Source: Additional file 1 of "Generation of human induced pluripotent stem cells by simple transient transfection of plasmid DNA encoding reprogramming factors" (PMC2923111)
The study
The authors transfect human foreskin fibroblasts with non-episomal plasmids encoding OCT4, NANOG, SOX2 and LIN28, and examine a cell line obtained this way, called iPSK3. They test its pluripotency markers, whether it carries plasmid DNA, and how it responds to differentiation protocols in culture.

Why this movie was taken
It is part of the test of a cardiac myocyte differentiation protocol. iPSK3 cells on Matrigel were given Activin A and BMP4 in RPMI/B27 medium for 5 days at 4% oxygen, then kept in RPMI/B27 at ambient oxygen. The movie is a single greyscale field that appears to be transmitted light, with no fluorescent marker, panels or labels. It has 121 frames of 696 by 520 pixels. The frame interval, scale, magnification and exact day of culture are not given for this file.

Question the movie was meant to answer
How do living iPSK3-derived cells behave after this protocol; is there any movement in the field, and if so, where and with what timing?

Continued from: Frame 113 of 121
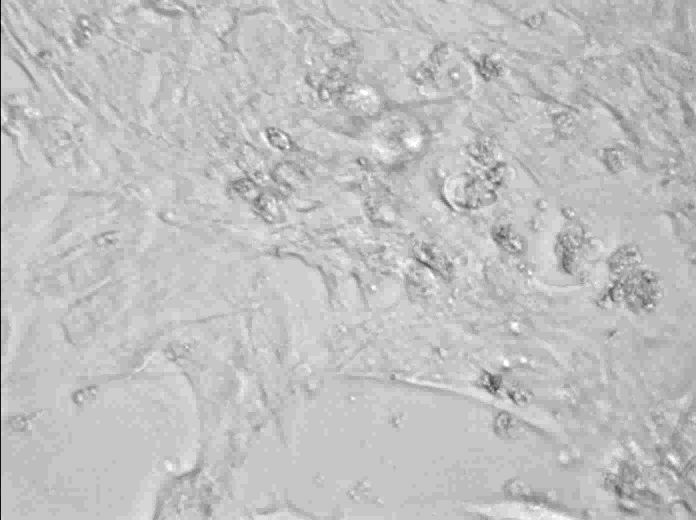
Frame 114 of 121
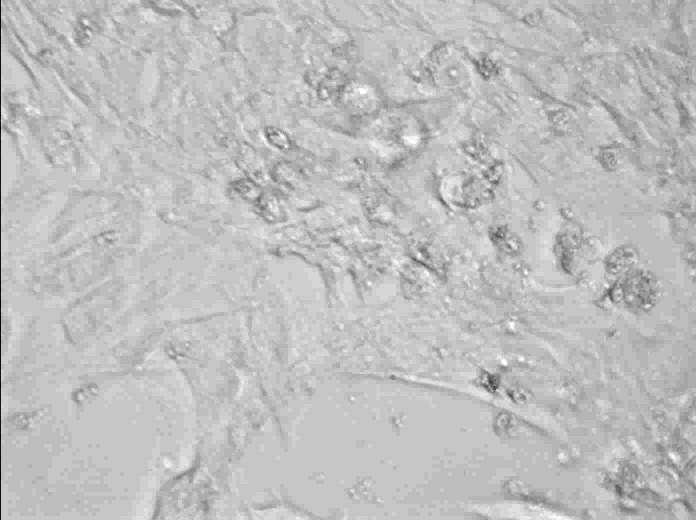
The contractile tissue is still shortening, and the third pull builds as the earlier two did. The dark-edged cells and the small bright body below them take the larger steps toward the middle of the layer, the small round cell and paired bright bodies somewhat smaller ones, and the ring-shaped cluster a smaller one still. The granular cells to the left stay nearly fixed, so the tissue between them and the dark-edged cells is now about 6% shorter. The dark cell on the taut strand has turned and begins to follow inward.

Calcium is probably still high, with cross-bridge force exceeding the elastic resistance. The pattern matches the step at frame 66, some 48 frames earlier, so the shorter interval seems to have changed when the twitch began rather than how it develops. That fits a variable pacemaker driving a stereotyped contraction. If the timing holds, the pull should slow within about two frames and begin recoiling near frame 118.

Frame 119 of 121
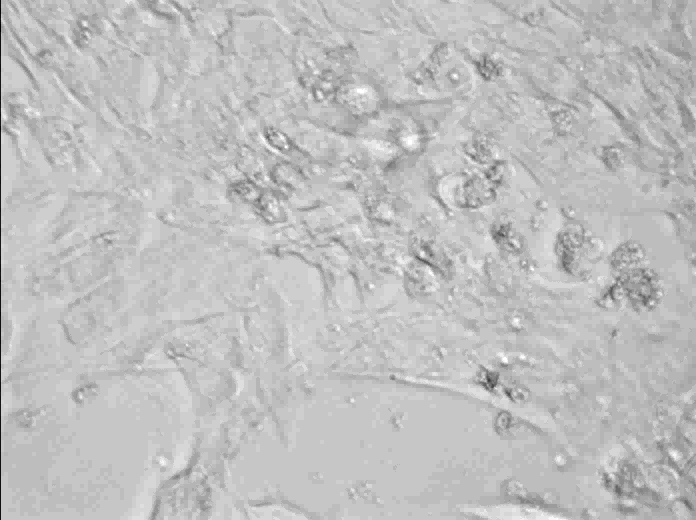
The contractile tissue passes the peak of its third pull and starts to relax, so this twitch keeps the time course of the earlier two. The sheet takes a last inward step through about frame 116, when the tissue above the bare patch is again about 9% shorter, then stalls. By frame 118 the dark-edged cells and the small bright body below them are sliding outward, and by frame 119 the ring-shaped cluster, the paired bright bodies and the small round cell are clearly following. Only the granular cluster beside the upper bright body is still near its peak. The granular cells to the left stay fixed.

Recoil thus begins about five or six frames after onset, as before and near the predicted frame 118, although this beat came early. The peak shortening also matches the first two beats, so the interval varies while the twitch itself does not, consistent with a variable pacemaker triggering a similar calcium rise and removal each time. The dark-edged cells again release slightly ahead, probably because they adjoin the shortening tissue, and the late cluster again lags. Full return remains to be seen.

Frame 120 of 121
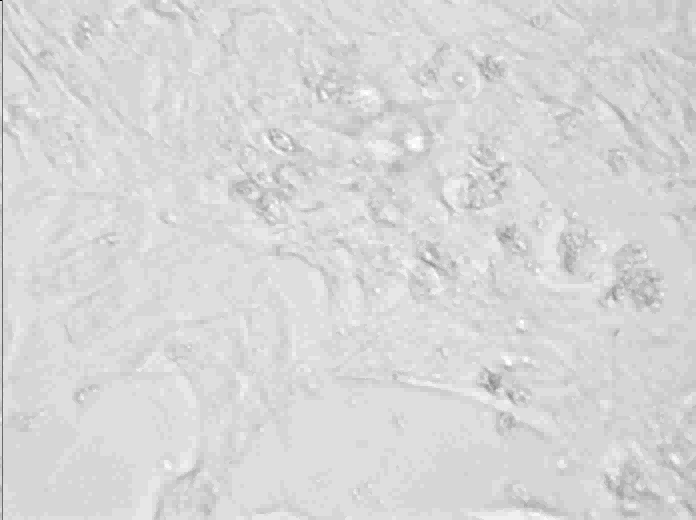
The contractile tissue is in the fast part of its third recoil, even though this frame also contains a jump of the whole image. The small round cell, the paired bright bodies and the dark-edged cells move outward by two to three times as much as cells that stayed put through every earlier twitch, such as the granular cells to the left and the rounded cell beneath the taut strand. That smaller common shift, together with abrupt brightening, is an image jump rather than cells losing their anchorage.

Relative to those fixed cells, the small round cell and bright bodies still take an outward step about as large as at the equivalent stage of the second beat. The distance between the left granular cells and the dark-edged cells, which an image jump cannot change, lengthens too, leaving only about a third of the peak shortening. This is what falling calcium, detaching cross-bridges and recoiling stretched neighbours would give. The loss of contrast in the dark band cannot by itself be read as the tissue rounding again.

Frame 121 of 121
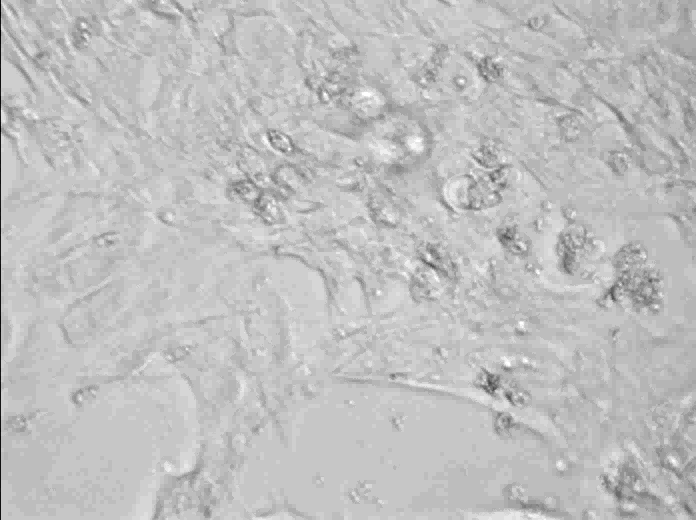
The contractile tissue has almost completed its third recoil. As brightness and contrast recover, the granular cells to the left and the rounded cell beneath the strand shift back with the image edge, confirming that their movement at frame 120 was not biological. The small round cell, the paired bright bodies and the dark-edged cells do not go back with them. Relative to those fixed cells most of the sheet has returned by about 80 to 90% of its pull, and the tissue above the bare patch is within about 1% of its resting length. The dark rim beside the larger bright body is rounded again, as after both earlier beats.

Calcium is probably falling and cross-bridges detaching while stretched matrix and neighbours restore length. The movie ends before a third rest can be seen. Three reversible twitches in one place, with onsets about 53 and 48 frames apart and equal shortening, strongly suggest spontaneously beating cardiomyocytes with a slow, slightly variable pacemaker. Without markers or a frame interval, cell identity and beat rate remain unproven.

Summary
The sheet is a mixed population of iPSK3 derivatives, part of which shortens and relaxes repeatedly while its neighbours are pulled passively. It rests through frame 11, contracts abruptly at frame 12, reaches a plateau near frames 15–16, recoils from frame 17 and is nearly back by frame 21. After a long rest it twitches again at frame 65, peaks near frames 68–69 and returns by about frames 75–78. A third twitch starts at frame 112, peaks near frame 116 and has largely recoiled when the movie ends. Shortening is concentrated in the tissue between the granular cells to the left and the dark-edged cells, just above the bare patch. This tissue wrinkles, and the distance across it falls by about 8–9% in every beat. The paired bright bodies and ring-shaped cluster move with little shortening around them, so they are mostly towed. The pull extends far across the upper and right-hand layer and draws in the strand, whereas the large clusters near the right margin barely follow.

The likely mechanism, known from other cardiomyocytes, is spontaneous depolarisation, calcium release and sarcomere shortening, then calcium removal while stretched matrix and neighbours restore length. None of these molecular steps is visible here. Frame 120 contains a small whole-image jump on top of real recoil.

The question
The movie answers the question clearly for movement and partly for timing and cell identity. One site beside the bare patch shortens three times, with the same pattern, the same extent and reversible recoil (frames 12–21, 65–78 and 112–121, the last return nearly complete). Quiet frames 21–64 and 78–111 separate the pulls, and no independently timed group appears. Onsets lie about 53 and 48 frames apart, so the beating is repeated but slightly uneven; two intervals cannot define a rhythm. Without the frame interval, rate in beats per minute is unknown. Spontaneously beating cardiomyocytes are the best explanation. The study's companion fluo-4 movie shows repeated calcium transients in another iPSK3-derived beating cluster, which supports this, but calcium and markers were not recorded in this field, so identity here remains inferred.

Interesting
1. The two intervals differ by about five frames, while peak shortening and the time from onset to recoil hardly change. A variable pacemaker may trigger a stereotyped contraction. Other iPSC-derived cardiac clusters vary by only about 3% on average (PMC6773847), so this pacemaker may be unusually unsteady. Confidence is low to moderate, with only three onsets. Long, time-stamped calcium or voltage recordings, with and without a pacemaker-current (HCN) blocker, would test this.

2. Release has a small but repeated order. The dark-edged cells beside the shortening tissue lead the ring-shaped cluster and bright bodies by less than a frame, while the granular cluster beside the upper bright body peaks about two frames later than most of the sheet in all three beats. Slower-relaxing cells or softer tissue could explain the lag. I am fairly confident of the order, but not the cause. Faster imaging with calcium recording and traction-force microscopy could separate these.

3. The most conspicuous moving objects are not where tissue shortens most. The dark rim beside the larger bright body folds into an oblique band in each pull, but the tissue around it keeps nearly its resting area, so it probably tilts while being towed. I am fairly confident of the shortening site, though shortening below the visible layer could differ. Focal stacks during beating, then α-actinin and troponin T staining of the tissue above the bare patch, would test it.

